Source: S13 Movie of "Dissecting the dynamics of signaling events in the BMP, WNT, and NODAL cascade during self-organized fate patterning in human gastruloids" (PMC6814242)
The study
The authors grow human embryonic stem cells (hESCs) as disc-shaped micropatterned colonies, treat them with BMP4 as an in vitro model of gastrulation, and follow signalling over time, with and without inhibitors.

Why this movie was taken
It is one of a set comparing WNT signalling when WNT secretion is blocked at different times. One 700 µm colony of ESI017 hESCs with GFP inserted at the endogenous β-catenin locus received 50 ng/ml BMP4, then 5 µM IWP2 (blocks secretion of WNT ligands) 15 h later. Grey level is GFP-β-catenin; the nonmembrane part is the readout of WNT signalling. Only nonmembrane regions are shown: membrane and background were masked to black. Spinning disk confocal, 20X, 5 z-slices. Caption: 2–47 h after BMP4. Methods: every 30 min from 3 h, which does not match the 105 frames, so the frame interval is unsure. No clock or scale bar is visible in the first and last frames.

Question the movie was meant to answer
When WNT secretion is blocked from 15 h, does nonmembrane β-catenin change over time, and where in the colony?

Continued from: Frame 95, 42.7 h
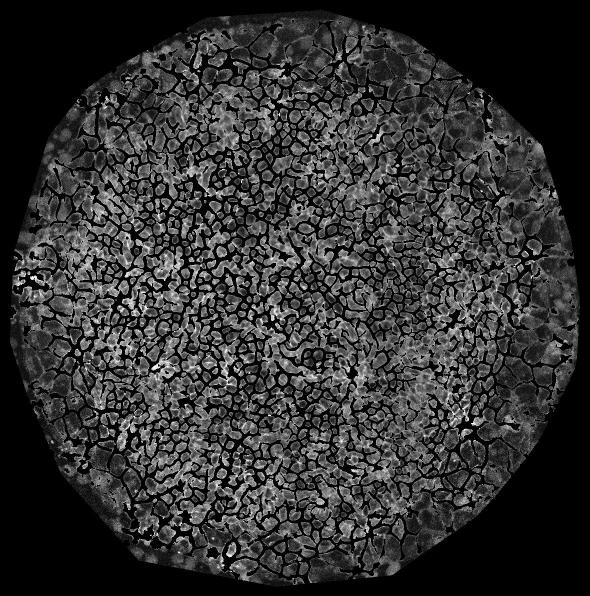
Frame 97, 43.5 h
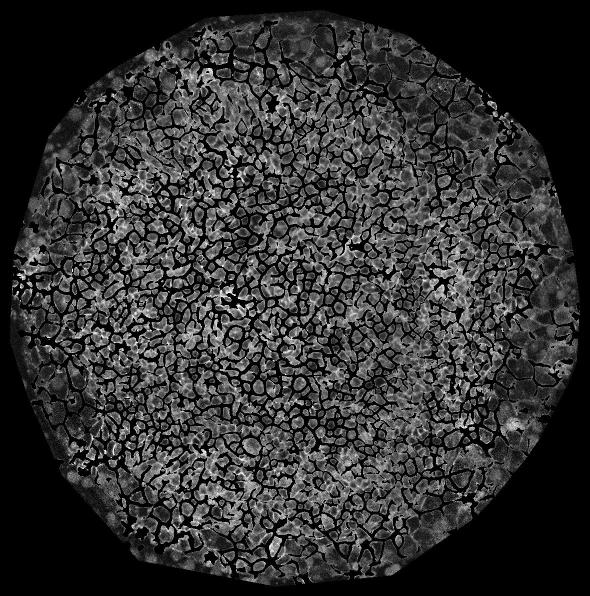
Cells keep contracting and probably leaving the sheet, and the active sites are now in the packed interior as well as at its boundary. Near the centre, bright cells with one curved around its neighbours appear at 43.1 h, and by 43.5 h they surround a thick masked knot. A second interior site shows a tiny bright profile at 43.1 h and only a masked knot by 43.5 h, fitting closure over an extruded cell. New stars form elsewhere in the interior.

The third boundary star keeps relaxing, with no bright profile by 43.5 h. On another side, the site that contracted at 40.9 h flares again: bright profiles crowd its masked junctions at 43.1 h and loosen by 43.5 h. A bright patch lay in the rim beside it before this flare and only looks rounder at 43.5 h, so it is not a cell just expelled there; shed or dying material is likelier. The flank knot persists but breaks into fragments nearer the edge, which could mark a dying cell.

More than twenty-eight hours into IWP2, packed cells hold their raised nonmembrane β-catenin level from the band to the centre, and the rim stays dimmer.

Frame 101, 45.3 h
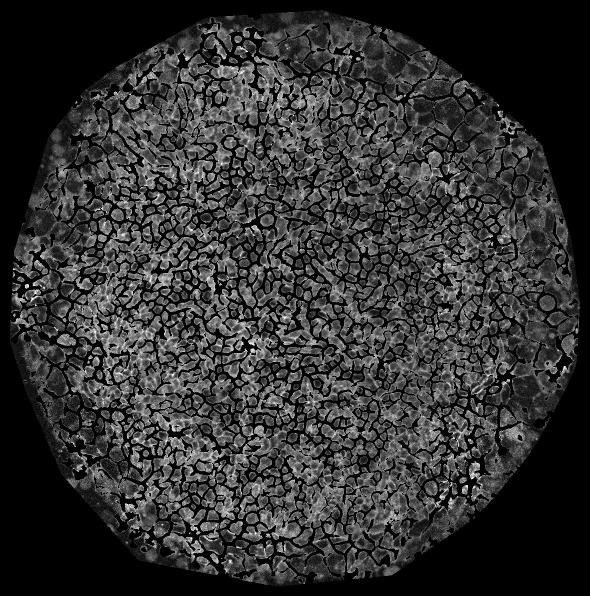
The packed epithelium is resolving its interior contractions quickly while tension persists at its edge. Near the centre, the thick masked knot shrinks by 44.0 h and ordinary packed cells hold the site by 44.4 h, as expected after an extrusion closes. New interior sites follow: at 44.8 h, bright cells crowd masked junctions at several points, and most have loosened by 45.3 h, leaving small stars. Their turnover within about half an hour fits contraction better than WNT-driven β-catenin accumulation.

The flank knot remains at the colony edge, so that site is not closing as interior ones do; dying cells or folded tissue may hold it. The bright patch in the rim is still in place at 45.3 h, more broken up, which suits shed or dying material lying there. Elsewhere in the rim, a round, thickly outlined cell persists from 44.4 h, probably in mitosis, though no division is seen.

About thirty hours into IWP2, packed cells keep their raised, fairly even nonmembrane β-catenin level, and the flat rim stays dimmer. The small differences between these frames are within its earlier fluctuation and show neither decay nor further rise.

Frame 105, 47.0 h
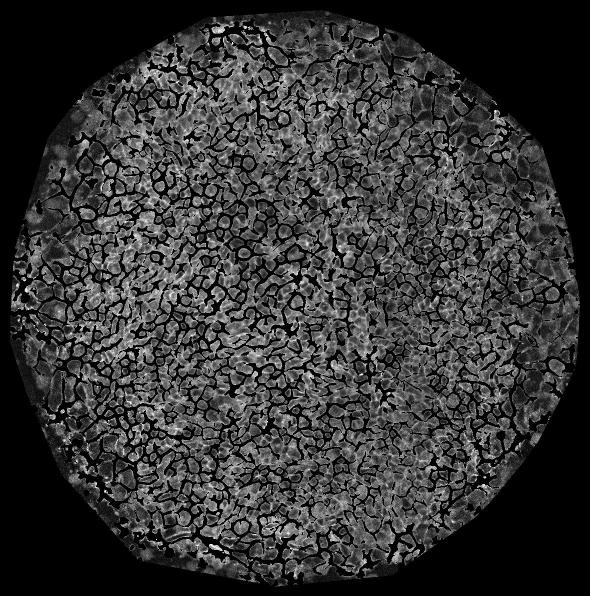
The packed epithelium ends the movie still turning over contractile sites and still high in nonmembrane β-catenin from the former band to the centre. In the interior, small bright profiles crowd a thick masked knot at 45.7 h and are gone by 46.1 h. Other stars form nearby, again too brief and local for lasting WNT-driven accumulation. The flank knot persists to 47 h with less bright debris, so dead or folded tissue remains likely there.

Smaller, brighter cells now occupy parts of the formerly wide rim, which narrows along one side; inward contraction or local crowding could do this. The companion colony without IWP2 instead ends with a wider flat rim. In other colonies, edge cells spread less when WNT secretion is blocked by 12 h (PMC9106331), so the block may limit spreading here too. The rounded rim cell still stands out at 46.6 h, over two hours after it appeared, which is long for mitosis, so my earlier reading is weakened.

About 32 hours into IWP2, nonmembrane β-catenin is neither lost nor confined to a ring. It rose from the band to the centre despite the block, but less than in the companion without IWP2. That fits a response started before 15 h that needs continued secretion for its full strength, though crowding and junctional signal may supply part of what is seen.

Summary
BMP4 is known to induce WNT ligands in hESC colonies. WNT inhibits the destruction complex, so β-catenin accumulates outside junctions; IWP2 stops new WNT from being secreted. At 2 h the colony is a continuous sheet with low, uneven nonmembrane β-catenin. By 12 h much of its margin has drawn inward and shed bodies lie over it. From about 17 to 20 h, masked contacts close around most cells, suggesting stronger junctional β-catenin or a flatter sheet. Star-shaped contractile foci, probably extrusions, become common by 23.6 h and turn over until the end. From about 27 h nonmembrane β-catenin rises in a crowded band 80–160 µm from the edge, forming a broken horseshoe by 31.9 h. The rise then moves inward, passing 200–250 µm at about 33–35 h and filling the centre by about 40 h, where it stays. Outside it lies a dim, flat rim, which smaller cells partly reoccupy by 47 h.

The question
Yes, it changes in time and place. After IWP2 at 15 h, nonmembrane β-catenin does not fall abruptly. From 23.6 h, cell interiors brighten by about 40%, first in the outer band and then toward the centre, at roughly 20–25 µm per hour (28.8–36.6 h). They hold that level to 47 h, while the flat rim stays dim. The companion colony without IWP2 shows the same edge-to-centre order but brightens by about 80% in the band, and one given IWP2 at 30 h lies between. So blocking secretion from 15 h probably weakens the WNT response without stopping its inward movement. Ligand already secreted, incomplete block or signalling that no longer needs new ligand could sustain it.

Limits remain. Packing rises as the front passes, and brightness partly follows it; among equally packed cells the rise is only about 25% here, against about 50% without IWP2. A colony whose BMP receptors were blocked at 11 h also brightened by about a third without a clear inward front. Residual junctional signal and thickness may therefore contribute, and each condition is one colony.

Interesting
First, the front travels to the centre long after secretion is blocked (28.8–40 h). WNT ligand spreading freshly from cell to cell may not be needed for the movement. NODAL activity is reported to propagate inward even without upstream WNT (PMC8789905), so something other than new WNT might time the rise. I am confident of the inward order, less so that it is all WNT signalling. A TCF reporter or AXIN2 staining, with IWP2 at several times and NODAL inhibited, would test it.

Second, a flat, dim rim forms despite the block but ends narrower, about 75 µm against 95 µm in the colony without IWP2, and narrows rather than widens after 36.6 h. Blocking WNT secretion at 0 or 12 h is reported to leave edge cells more densely packed (PMC9106331), so WNT may promote their spreading. Rim width and cell area in many colonies, with TFAP2C and ISL1 staining, would test this.

Third, contractile foci flare and resolve, often within an hour, and three line the packed–flat boundary at 41.4 h. Crowding and a tension mismatch may favour extrusion there. Similar foci occur without IWP2, so the block does not cause them. Contraction is likely; cell loss is less certain. Live myosin and caspase reporters, z-stacks and laser cuts could separate extrusion, apical constriction and division.

